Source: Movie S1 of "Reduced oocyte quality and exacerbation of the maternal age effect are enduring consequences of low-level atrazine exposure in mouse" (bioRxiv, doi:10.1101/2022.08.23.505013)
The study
The authors give female C57BL/6J mice the herbicide atrazine in drinking water, during development (through the dam, from embryonic day 0.5 to weaning) or in adulthood, and examine their oocytes, including chromosome behaviour in the meiotic divisions.

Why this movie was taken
It is one of three example movies from live imaging of meiosis I in oocytes matured in culture. The live imaging compared unexposed controls with developmental high-dose exposure (33 mg/L); the legend does not say which group this oocyte came from. Single panel, one oocyte. Chromosomes are labelled with the DNA dye SiR-DNA (white); nothing else is labelled. Confocal imaging at 37°C, 18 z-sections 2 µm apart, one time point every 6 min; how the z-sections were combined for display is not stated. The printed clock is hh:mm, from -00:30 to 00:18, with zero at a reference point in the division chosen by the authors. Scale bar 10 µm.

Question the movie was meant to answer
How are the chromosomes arranged in this oocyte, and how do they move during meiosis I?

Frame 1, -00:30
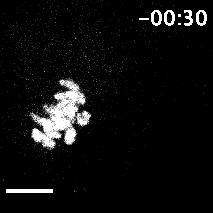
A mouse oocyte in meiosis I must separate 20 bivalents, each a pair of homologous chromosomes joined by crossovers and held by cohesin along the arms. From other work, the oocyte builds its spindle without centrioles, and microtubules attached to the kinetochores pull each pair toward opposite poles until the bivalents line up at the equator. Once the checkpoint is satisfied, APC/C activates separase, which cuts arm cohesin so that homologues part while sister chromatids stay together. One set then goes into the polar body. SiR-DNA shows only the chromosomes, so spindle, kinetochores and cortex must be inferred. The movie tests whether every chromosome aligns and separates properly; this oocyte's exposure group is not given.

At -00:30 the homologues have not yet separated. The condensed chromosomes are gathered in one ragged band about 15 µm long, like a loose metaphase I plate. Several elongated bodies lie across the band, as bivalents under tension along the spindle axis would. Two compact bodies stand out on one flank: their centres lie about 4–5 µm from the band's midline, but the gaps to their neighbours are under 1 µm, so both are close to the plate. They may be bivalents still congressing or misaligned, or possibly unpaired univalents; if the z-sections were projected, a tilted plate could also make them look displaced. Their later movement should help decide.

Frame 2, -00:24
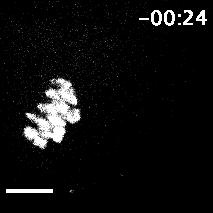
The spindle is probably still drawing its chromosomes toward the equator, and the homologues have not begun to part. Both outlying bodies have closed most of their gap to the main mass and now touch its flank, having moved roughly 0.5–1 µm farther than the band itself in 6 min. That favours late congression, with kinetochore microtubules pulling laggards inward, although they still protrude and a slight turn of a tilted plate could also close the gaps. Whether they are bivalents or univalents remains open.

The band is more compact, and its members stand out as roughly parallel bodies lying across it, as expected for bivalents stretched between opposite poles while arm cohesin holds. The whole group has also shifted about 1.5–2 µm together. This could be spindle movement, which carries the meiosis I spindle to the cortex in mouse oocytes, or simply drift of the oocyte; with no cortex label the two cannot be separated.

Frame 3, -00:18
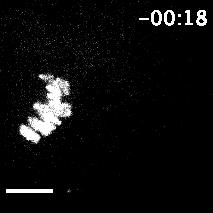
The spindle is still tightening its metaphase I plate, and no homologues have parted. Along the half of the band that includes the terminal bivalent, the chromosomes now lie as parallel bars about 5 µm long across the equator, as expected when both homologues are pulled poleward while arm cohesin holds. The outlying body nearest this end can no longer be told apart from the plate, so it has probably congressed, though rotation could also hide it.

The second outlier moved about 2 µm, somewhat farther than the plate's roughly 1.5 µm, and its centre is now about 0.7 µm nearer the midline. It therefore still seems to be drawn inward, although it protrudes from the flank. Near the far end the plate remains uneven, with a thin body projecting toward one pole side and a fainter one toward the other. Their dimmer signal may mean they lie at another depth, so a tilted or curved plate remains possible. From other work, mouse oocytes can enter anaphase with a few misaligned bivalents because their checkpoint responds weakly to them [PMC3898714], so these matter most. The group's continued shift still fits spindle migration or drift.

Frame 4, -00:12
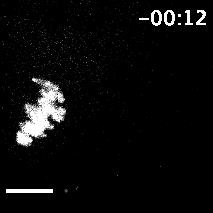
The homologues are still joined, so arm cohesin has probably not yet been cut, but the plate's orderly look has loosened. The terminal bivalent, a bar about 5 µm long one frame ago, is now a stubby body of roughly 3.5 µm, and its gap to its neighbour has nearly closed. Anaphase would pull such bars longer and then split them, so shortening argues against it. Probably the spindle or this bivalent turned and is now seen more end-on; a brief loss of tension as kinetochore attachments are corrected is also possible.

The remaining outlier shifted about 1.6 µm, the same as the plate, and still protrudes, with a clearer notch beside it. It is therefore being carried along rather than congressing, as would a chromosome held off the equator or one displaced only by viewing angle. At the far end, the thin projection now runs into a faint curved rim, which fits a tilted or curved plate but could also be a stretched bivalent. The shared shift continues, by spindle migration or drift.

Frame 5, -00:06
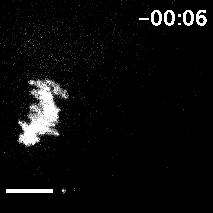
The spindle still holds its homologues in one connected mass, so full anaphase has not begun, but the bivalents look more strongly pulled or differently oriented. Near the terminal end, thin arms now project from both flanks, as expected if kinetochores draw homologues poleward while arm cohesin resists. The terminal bivalent has merged with its neighbours, so its earlier shortening cannot be followed further.

The remaining outlier and its notch have disappeared into a smoother flank. It may have joined the plate, which weakens my suggestion that it was held off the equator. But the plate's long axis also turned by roughly 6–10° in this interval, so a rotating spindle could equally have hidden it.

At the far end, the faint rim now stands out as a limb nearly 6 µm long, meeting the thinner projection in an arch. This could be a highly stretched bivalent, perhaps starting to part, or two chromosomes overlapping at another depth. The group's steady shift of about 1.6 µm per interval has nearly stopped, although faint specks elsewhere in the field keep creeping the same way by about 0.5 µm. The end of stage drift therefore does not explain the halt; the spindle may have paused, or the oocyte itself stopped moving.

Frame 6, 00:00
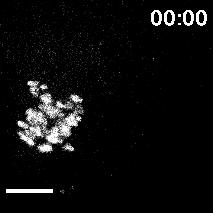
The oocyte has entered anaphase I: separase has probably cut arm cohesin, and the homologues are parting. Within one 6 min interval the single mass has resolved into two uneven, roughly facing groups whose centres lie about 6 µm apart, with a dark gap between them over part of their length. This agrees with the authors' clock, which sets zero at anaphase I onset.

The split is not yet clean. Several bodies toward the far end still span the space between the groups, and may be homologues parting late or chromosomes overlapping in depth. At that end, where the arched limb lay, separate bodies now sit at opposite sides about 9–10 µm apart. A stretched bivalent that came apart would leave them so, but two overlapping bivalents would too. A small body about 2 µm long lies alone at the near end, beyond the rest of its group. It could be a dyad pulled off-line or a single chromatid; size alone cannot say. Nearly all the widening is toward one side, so the whole spindle may have shifted as it separated its chromosomes.

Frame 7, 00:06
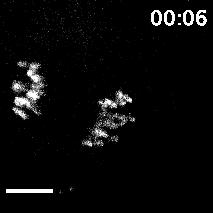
The spindle is now driving the two homologue sets well apart. Their centres have gone from about 6 µm to roughly 18 µm apart, or about 2 µm per minute. In other mouse oocytes the meiosis I spindle lengthens in the first 12 min or so of anaphase while chromosomes also travel toward its poles [PMC6168559], so both movements probably contribute here, though without labelled microtubules their shares are unknown.

A gap of about 10 µm between the sets holds no visible chromosome, so the bodies that spanned it at 00:00 were parting slightly late or overlapping in depth, not persistently lagging. The lone body at the near end is no longer isolated; it has probably rejoined a set, most likely the nearer one, which weakens the off-line reading. One faint arm about 2 µm long trails from the opposite set toward the midzone, as a dragged arm would.

The sets did not move equally: one travelled about 10 µm and its partner about 6 µm, largely sideways, so the midpoint between them moved about 5 µm and the whole division apparatus shifted. Both sets remain ragged. The one that travelled farther is dimmer, perhaps deeper and tilted. Equal segregation cannot be judged, because individual dyads overlap too much to count.

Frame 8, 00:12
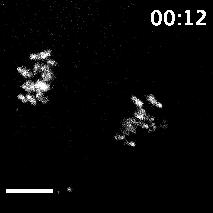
The spindle is still separating the homologue sets, but more slowly: their centres are now about 23 µm apart, a gain of roughly 5 µm in 6 min against about 12 µm in the previous interval. In other mouse oocytes spindle elongation is confined to about the first 12 min of anaphase I, while chromosomes keep travelling to the poles throughout [PMC6168559]. The slowing may therefore mean that elongation is nearing its end, although separation in depth would be missed if the sections are flattened.

The zone between the sets has widened to about 16 µm and holds no visible chromosome. The arm that trailed toward the midzone has shortened or folded into its set, so nothing here suggests a persistent laggard.

The more distant, dimmer set moved about 6.5 µm outward, while its partner moved about 3 µm, largely sideways and slightly inward. The whole division apparatus has therefore shifted. Faint specks elsewhere in the field moved only about 0.3 µm, the other way, so stage drift does not explain it. Spindles in other mouse oocytes migrate again after anaphase onset, pushing one pole into the forming polar body [PMC6168559]; that probably happens here, though a turning oocyte is possible. The dimmer set's bodies are scattered and short, probably dyads seen at a new angle. Neither set has compacted, and dyads still overlap too much to count.

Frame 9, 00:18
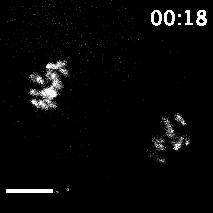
The spindle is still carrying the two homologue sets apart at the recent pace: their centres are now about 28 µm apart, another gain of roughly 5 µm. This late separation is probably mostly chromosomes completing their run to the poles, because in other mouse oocytes the meiosis I spindle has finished lengthening by about this time [PMC6168559]; unlabelled microtubules leave that as inference.

The brighter set travels largely as a unit, its main bodies keeping their arrangement while drawing slightly closer. The dimmer partner moved about 8 µm outward and the brighter set followed by about 3 µm. Faint specks elsewhere in the field again shifted only about 0.3 µm, the other way, so the continued advance fits spindle migration after anaphase onset better than stage drift, although a turning oocyte cannot be excluded. If so, the dimmer, leading set is probably the one bound for the polar body. It shows fewer distinct bodies, probably because some lie deeper or overlap, so this is not evidence of chromosome loss.

No chromosome is visible between the sets, so neither early outlier became a visible persistent laggard. Segregation looks orderly, and the authors present this oocyte as normal segregation. A direct count of each set, polar body extrusion and exposure group remain undetermined from the frames.

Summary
In meiosis I, the oocyte's spindle pulls kinetochores of paired homologues toward opposite poles while arm cohesin holds each bivalent together; from other work, separase then cuts that cohesin. Only DNA is labelled, so the machinery is inferred. At -00:30 the chromosomes formed a ragged band with two bodies protruding from one flank, less than 1 µm from their neighbours. By -00:18 one had merged with the plate, and bars about 5 µm long lay across the equator, as expected of bivalents under tension. At -00:12 the order loosened, possibly because bivalents or the spindle tilted. By -00:06 the plate had turned by roughly 6–10°, the second outlier was no longer distinct, and arms projected from both flanks.

At 00:00, which the authors define as anaphase I onset, the mass had split into two sets about 6 µm apart, so cohesin had probably been cut. The spindle carried the sets to about 18 µm apart by 00:06, 23 µm by 00:12 and 28 µm by 00:18. Bodies spanning the gap at 00:00 had cleared by 00:06. Two later frames in the file, to 00:30, show the sets about 30 µm apart and drawn into narrow bars. Polar body extrusion was not seen.

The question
The movie answers most of this. The chromosomes were gathered in an equatorial plate, but not perfectly: two bodies protruded from it at -00:30, and both had apparently joined by -00:06, although rotation could hide them. Their movement in anaphase is clearer. The single mass divided between -00:06 and 00:00, and from 00:06 two sets moved apart with no visible chromosome left between them. Segregation therefore looked orderly, with brief late parting or overlap at 00:00 and no persistent laggard, and the authors' legend calls it normal. In their movie of lagging, by contrast, chromosomes remain between the sets after anaphase onset. Overlapping and dim dyads prevent a count here, so equal segregation rests on the authors' reading. One oocyte of unstated exposure group says nothing about atrazine's effect, and the authors suspect that the dye itself raised errors in their controls.

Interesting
1. The last outlier merged with the plate only between -00:12 and -00:06, just before anaphase. This could mean that the checkpoint waited for it, or that anaphase timing was independent of it, since a few misaligned bivalents barely delay mouse oocytes [PMC3898714]. Confidence is low, because the plate turned in the same interval. Kinetochore and Mad2 labels, imaged every minute, would test it.

2. Separation slowed from about 2 µm/min to about 0.8 µm/min after 00:06. In other mouse oocytes the spindle lengthens by about 8 µm during the first 12 min of anaphase I while chromosomes move poleward throughout [PMC6168559], so the fast stage may combine both movements and the slow stage may be mostly travel to the poles. The slowing is fairly certain in the displayed plane; its cause is not. Labelled poles and kinetochores, tracked in three dimensions, would separate the two.

3. Relative to the plate at -00:06, the dimmer set ended about 28 µm away and its partner only about 6 µm. Faint specks elsewhere in the field moved about 1 µm or less between 00:00 and 00:18, opposite to the advance, so stage drift does not explain the asymmetry. Actin-driven spindle migration after anaphase onset, which pushes one pole into the polar body in other mouse oocytes [PMC6168559], is the likeliest cause, though oocyte turning remains possible. Membrane and actin labels would show whether the leading set enters the polar body, and blocking actin assembly at anaphase onset should abolish the shift.

